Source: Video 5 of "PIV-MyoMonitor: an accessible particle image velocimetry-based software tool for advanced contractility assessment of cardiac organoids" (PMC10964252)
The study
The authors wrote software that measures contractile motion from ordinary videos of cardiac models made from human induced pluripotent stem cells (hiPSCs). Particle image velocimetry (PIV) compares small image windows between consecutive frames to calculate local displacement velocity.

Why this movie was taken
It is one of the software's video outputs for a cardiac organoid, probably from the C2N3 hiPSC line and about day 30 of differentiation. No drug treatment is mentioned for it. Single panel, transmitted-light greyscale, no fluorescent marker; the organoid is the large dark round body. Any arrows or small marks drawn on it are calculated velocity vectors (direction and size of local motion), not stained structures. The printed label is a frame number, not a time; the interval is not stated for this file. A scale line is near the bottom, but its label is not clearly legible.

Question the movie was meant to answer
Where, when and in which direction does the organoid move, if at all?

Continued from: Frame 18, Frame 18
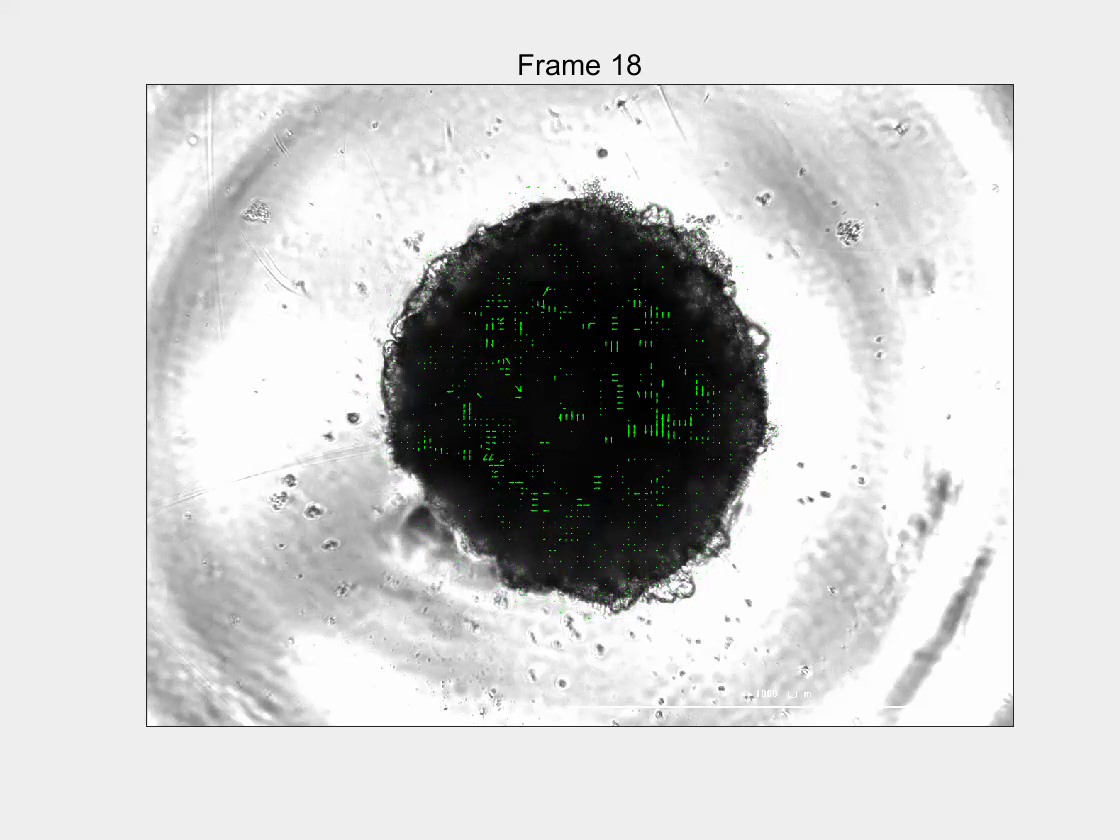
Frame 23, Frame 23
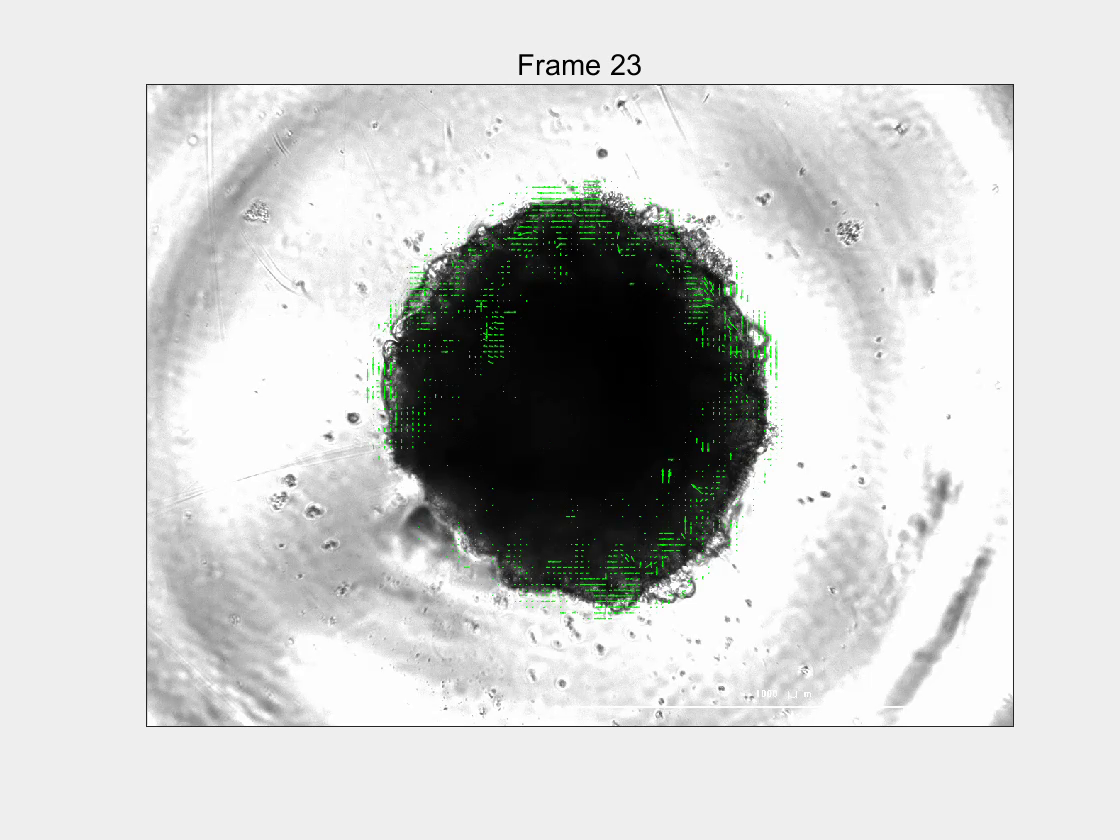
The organoid rests through frame 22, then begins a third beat. At frame 23 the vectors return in the familiar pattern, sideways along the top and bottom, vertical at both flanks and oblique at the upper right shoulder, while the protrusions still hold almost their resting positions. These vectors therefore mark displacement into the next frame, where the upper rim should move left if the stereotyped contraction repeats.

Onsets at frames 3, 13 and 23 give two equal intervals, making regular spontaneous pacing more convincing. However, one-frame sampling hides smaller variations, and without a frame interval there is no rate. A steady pacemaker-like group, depolarising to threshold during each rest and exciting the same coupled muscle, would probably explain both the timing and the pattern.

The core vectors vanish by frame 19 without leaving any rim displacement. Their bursts at frames 9 and 18 also fall at different phases of the ten-frame cycle, which further supports tracking noise.

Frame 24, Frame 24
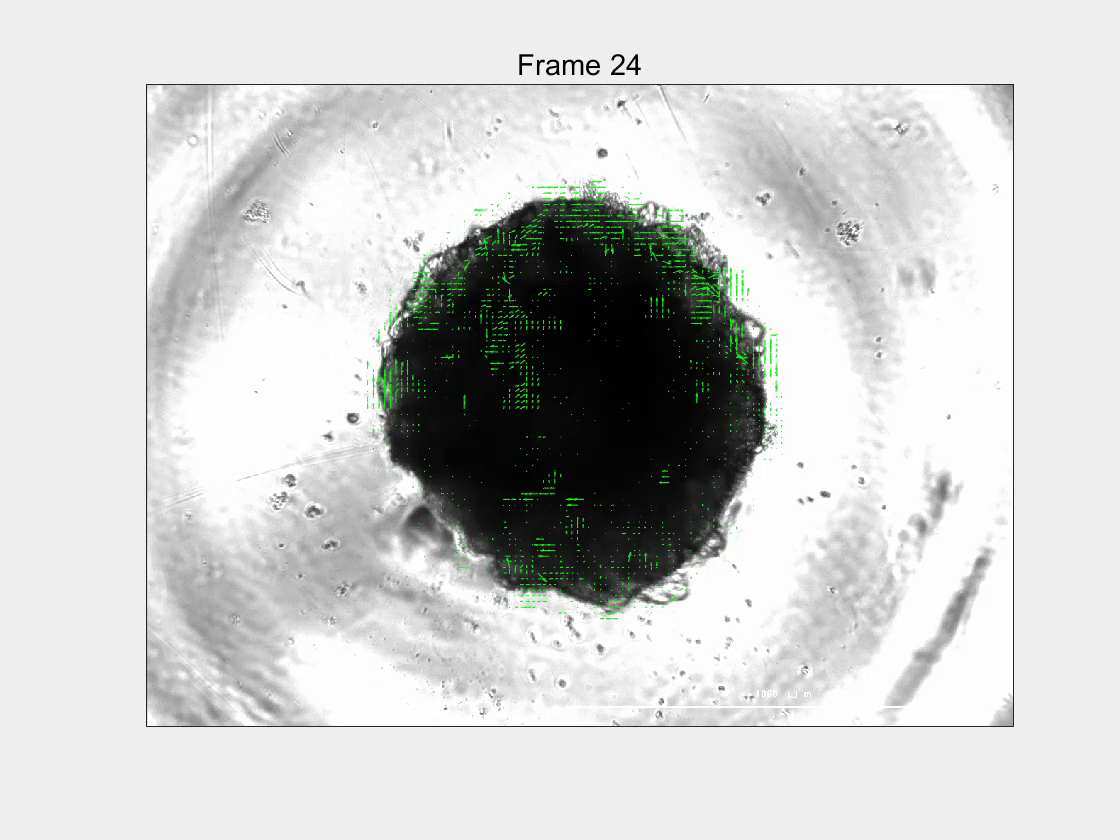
The organoid contracts for the third time, fulfilling the prediction from frame 23. Within one frame the upper rim's protrusions move left, the right flank's vesicle is drawn left and up, the lower right protrusions shift left and slightly down, and the left edge bulges slightly outward. The debris and the neighbouring dark mass stay put. The displacement occurs ten frames after frame 14, so timing and shape both repeat, as expected if one pacemaker source excites coupled cardiomyocytes through a fixed tissue layout.

This leftward displacement fits within one frame interval, so its speed and true peak may be missed. Vectors again forecast the uneven next step: strong along the upper rim, right shoulder and left flank, sparse at the lower right. If the earlier beats are a guide, the upper tissue will swing up and right while the lower right tissue stays left. The oblique core patch remains uncertain in opaque tissue.

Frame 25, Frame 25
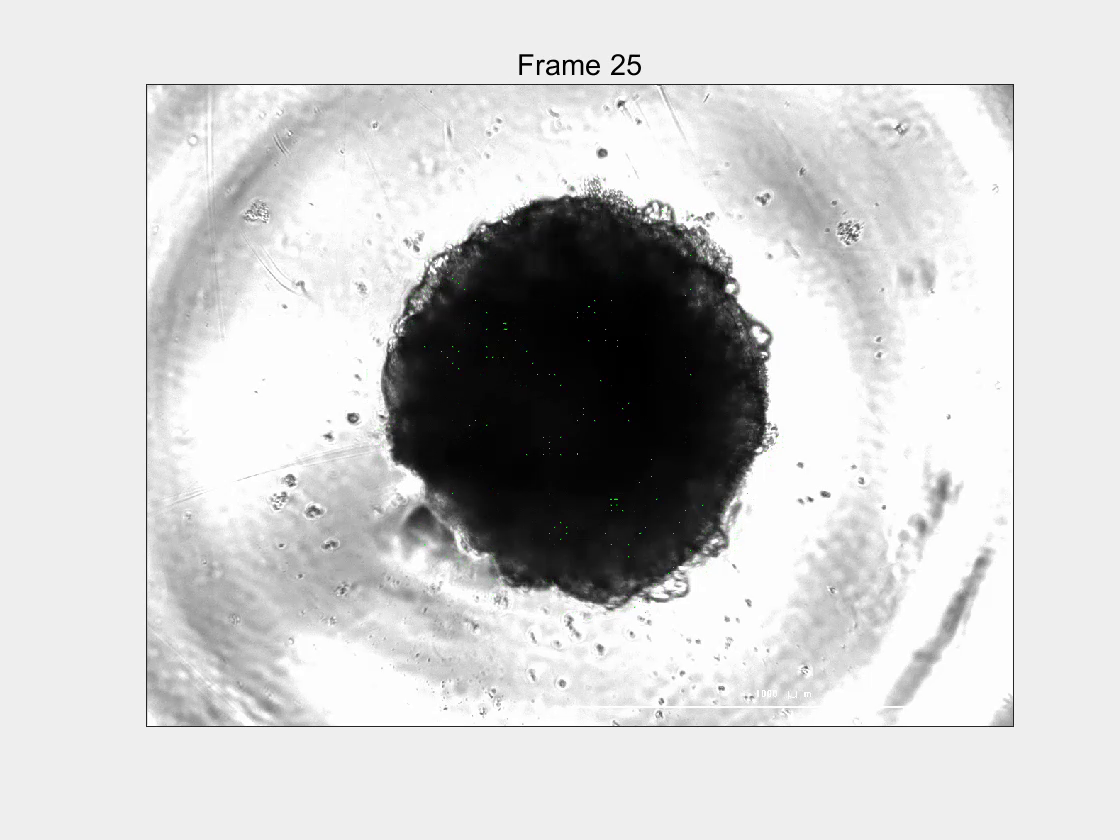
The organoid swings to its raised position for the third time. The right flank's vesicle moves outward and down but still sits above rest, the upper rim rises and moves right, and the left edge draws inward past its resting place, undoing its outward bulge. The lower right protrusions move only slightly right and remain left of rest by about 1% of the diameter. Debris stays fixed. Part of the leftward displacement has therefore reversed while an upward one has grown, so this is not yet diastole.

The displacement here is slightly smaller than in the previous two beats at the same point, as if this frame caught the swing a little later. That may reflect a small shift between the beat and the video frames, and not weaker muscle. Cardiomyocyte force may be starting to fall, but calcium and crossbridges are not seen.

Vectors are almost absent, forecasting the same pause into frame 26. A repeated video frame would explain its recurrence without any biological pause.

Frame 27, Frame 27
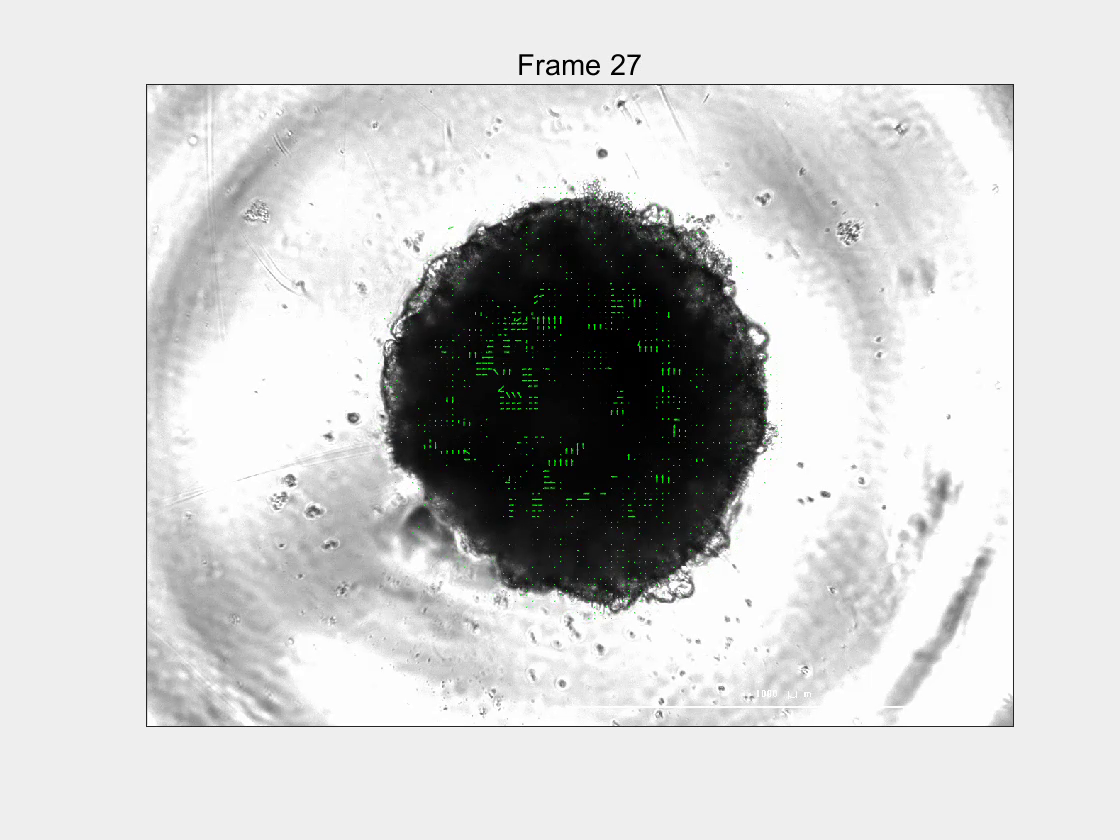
The organoid completes its third beat as it did the first two, by dropping back to its resting shape. Tissue positions are unchanged between frames 25 and 26, probably a repeated frame, and vectors then return around the rim. By frame 27 the upper rim, both flanks and the bottom have all moved down and the lower right protrusion has slid clearly right, leaving only a small offset; the debris stays fixed. The whole rim returns together, as expected if one fall in muscle force lets the stretched tissue recoil. The small remainder could be viscous creep of matrix and non-muscle cells.

The scattered core vectors at frame 27 lack matching rim motion. Their bursts at frames 9, 18 and 27 are nine frames apart, while beats start every ten, so they fall one frame earlier in each beat. The two earlier bursts also coincided with a small brightness change across the still background. This points to a periodic video-coding artefact in featureless tissue, not deep contraction.

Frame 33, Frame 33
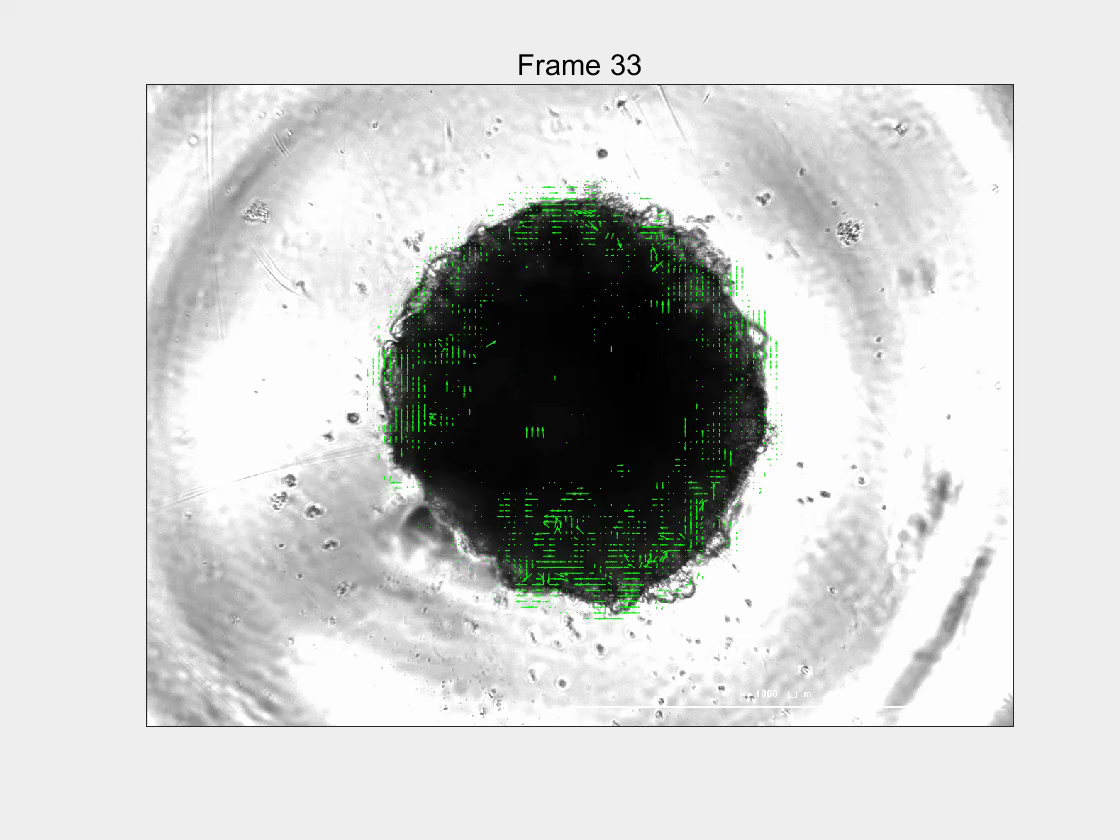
The organoid rests through frame 32, apart from a trace of creep into frame 28, then begins a fourth beat. At frame 33 the rim vectors return, sideways along the top and bottom and vertical at both flanks. This time a first displacement is already visible: the upper right flank has moved left and up by about 0.6% of the diameter and the upper rim very slightly left, while the lower right has not moved. The upper right may lead, from earlier excitation or more compliant tissue, though one frame cannot tell which.

Strong vectors at frames 3, 13, 23 and 33 are ten frames apart, but this beat is caught slightly further along, so the period is probably just under ten frames. Motion fills less than half of each cycle, so each contraction starts from nearly the same shape. Slow diastolic depolarisation probably sets the interval; funny current, one contributor, has been recorded in human iPSC-derived pacemaker cardiomyocytes (PMC8245366). External pacing would look equally regular; none is mentioned.

Faint points along the rim at frame 32 probably marked this first movement. The core burst vanished by frame 28; if it is a nine-frame coding artefact, it should return near frame 36.

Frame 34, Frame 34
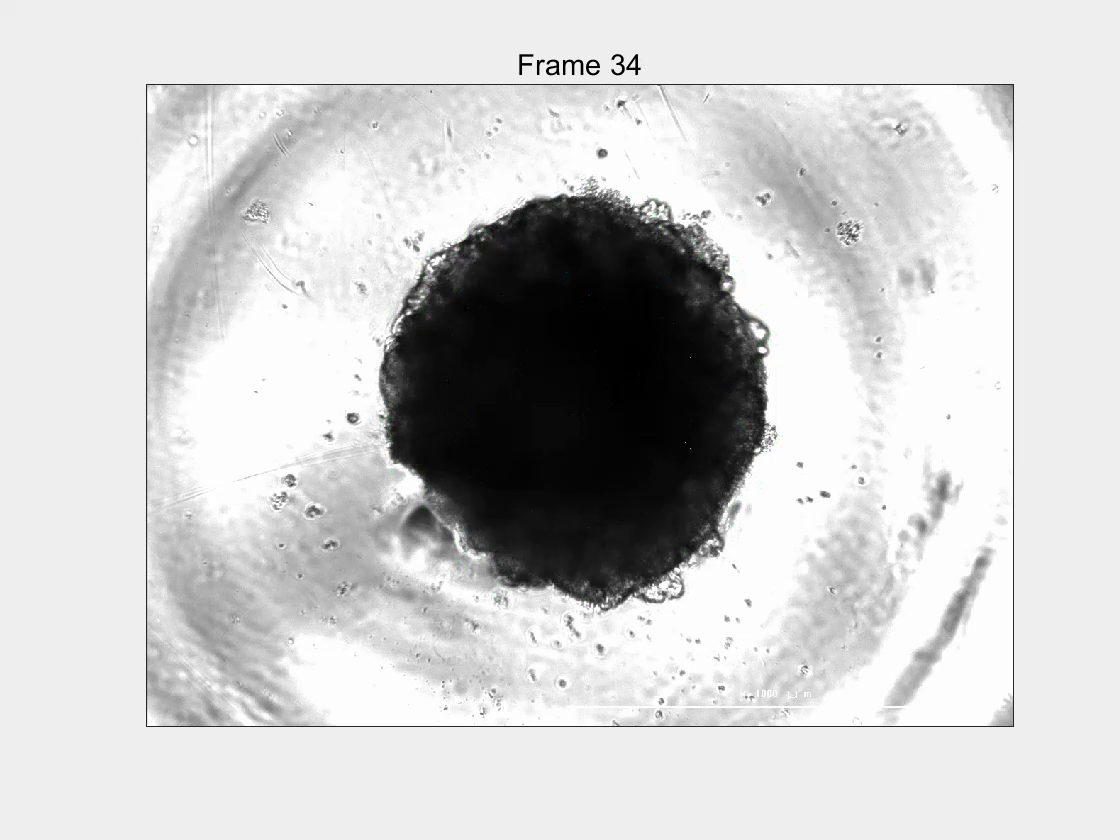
The organoid contracts for the fourth time and is caught between its two usual displaced positions. The upper rim stands both left of and above rest, the right flank's vesicle has risen by nearly 2% of the diameter but is back near its resting distance from the centre, and the lower right protrusions have moved strongly left, by 1.5 to 2%. The debris and neighbouring dark mass stay fixed. Earlier beats showed the leftward shift in one frame and the raised position in the next; this frame combines them, as expected if a similar left-then-up sequence is sampled at an intermediate moment. The contraction itself need not have changed.

The lower right tissue is further left here than in any earlier sampled frame, so its peak displacement probably comes after that of the upper rim. Later excitation, slower muscle or stiffer tissue could each delay it.

Almost no vectors remain, so the tissue should show the same shape in frame 35. That could be a brief hold at peak force, but a repeated video frame would look the same.

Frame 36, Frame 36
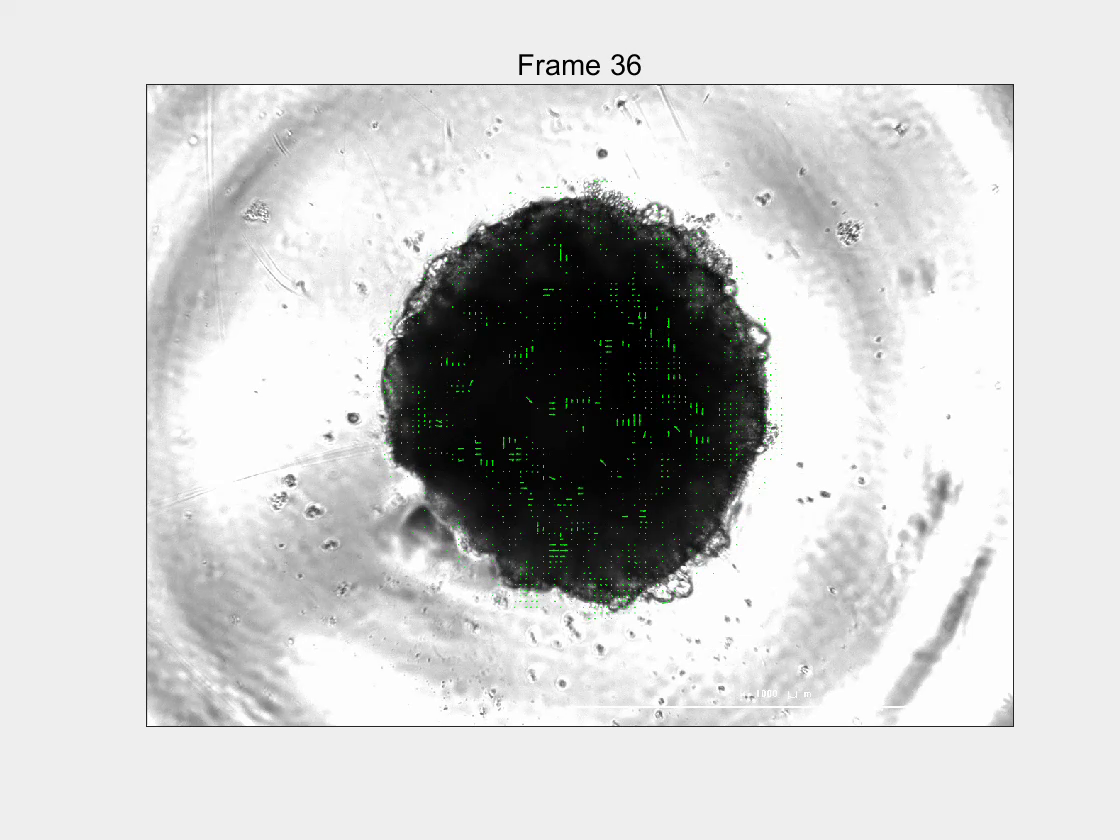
The organoid returns most of the way to rest in one step. Tissue positions are unchanged between frames 34 and 35, probably a repeated frame, and strong vectors at frame 35 surround nearly the whole rim, including the lower right. By frame 36 the lower right protrusions have moved clearly right, the right flank's vesicle has dropped and the upper rim has moved down and right, while the debris stays fixed. A residual offset of about 0.4% of the diameter remains, mostly upward, and the faint rim vectors suggest that it is still shrinking.

Upper and lower tissue return together, so this beat gives no sign of slower relaxation below. Falling calcium and crossbridge detachment probably let the elastic tissue recoil, though neither is seen; the tail could be viscous creep or the last fall of force.

The core burst has returned nine frames after frame 27, as predicted, strengthening the case for a coding artefact rather than deep contraction.

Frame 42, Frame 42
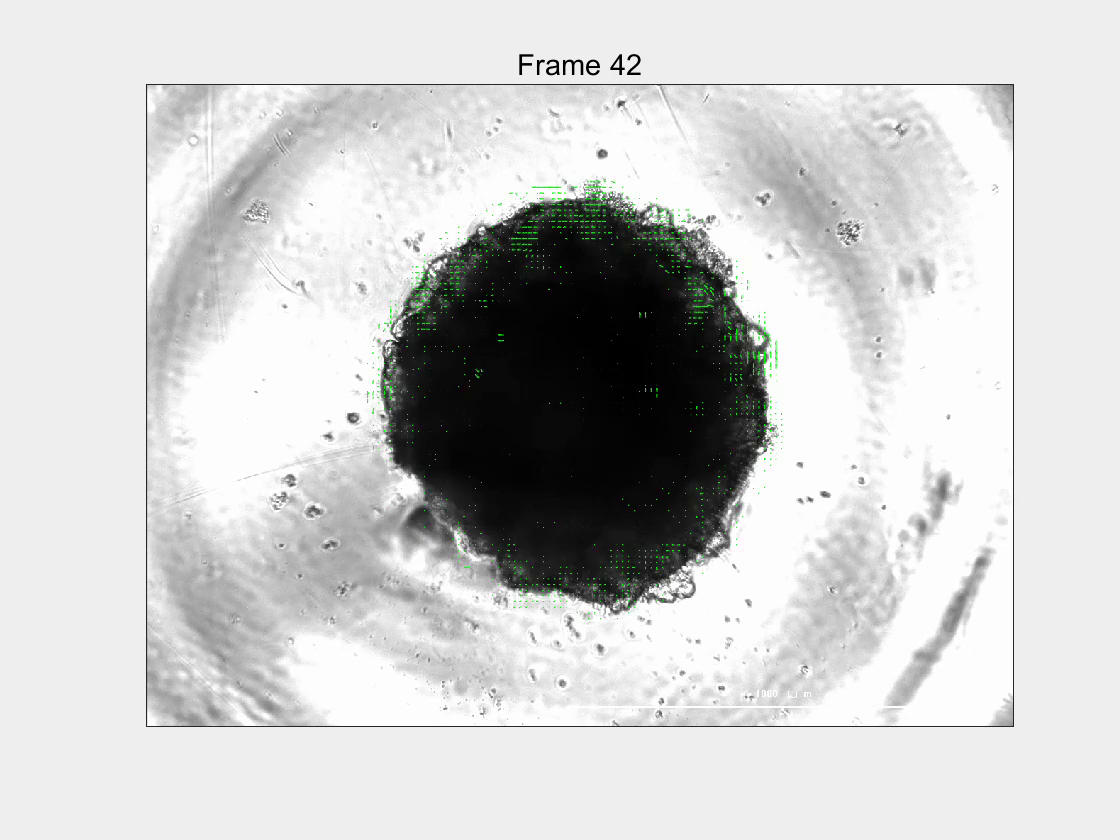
The organoid finishes relaxing and rests through frame 41, then begins a fifth beat. The remaining upward offset is nearly lost by frame 37, so the faint rim vectors at frame 36 marked only the tail of the recoil. At frame 42 the vectors return while the protrusions still hold their resting positions, so the displacement itself lies in the next step.

This onset comes nine frames after the last strong one, not ten. A steady period slightly under ten frames would explain it, as would small pacemaker variability or uneven video frames.

The vectors are strongest sideways along the upper rim and obliquely to vertically at the upper right shoulder and right flank, but weak along the bottom. Sampling may catch an early slice of contraction, in which upper tissue moves first and lower tissue follows, in keeping with the early movement of the upper right flank at frame 33. That order could reflect spreading excitation or uneven stiffness. Lower tissue that moves further left after frame 43 would support it.

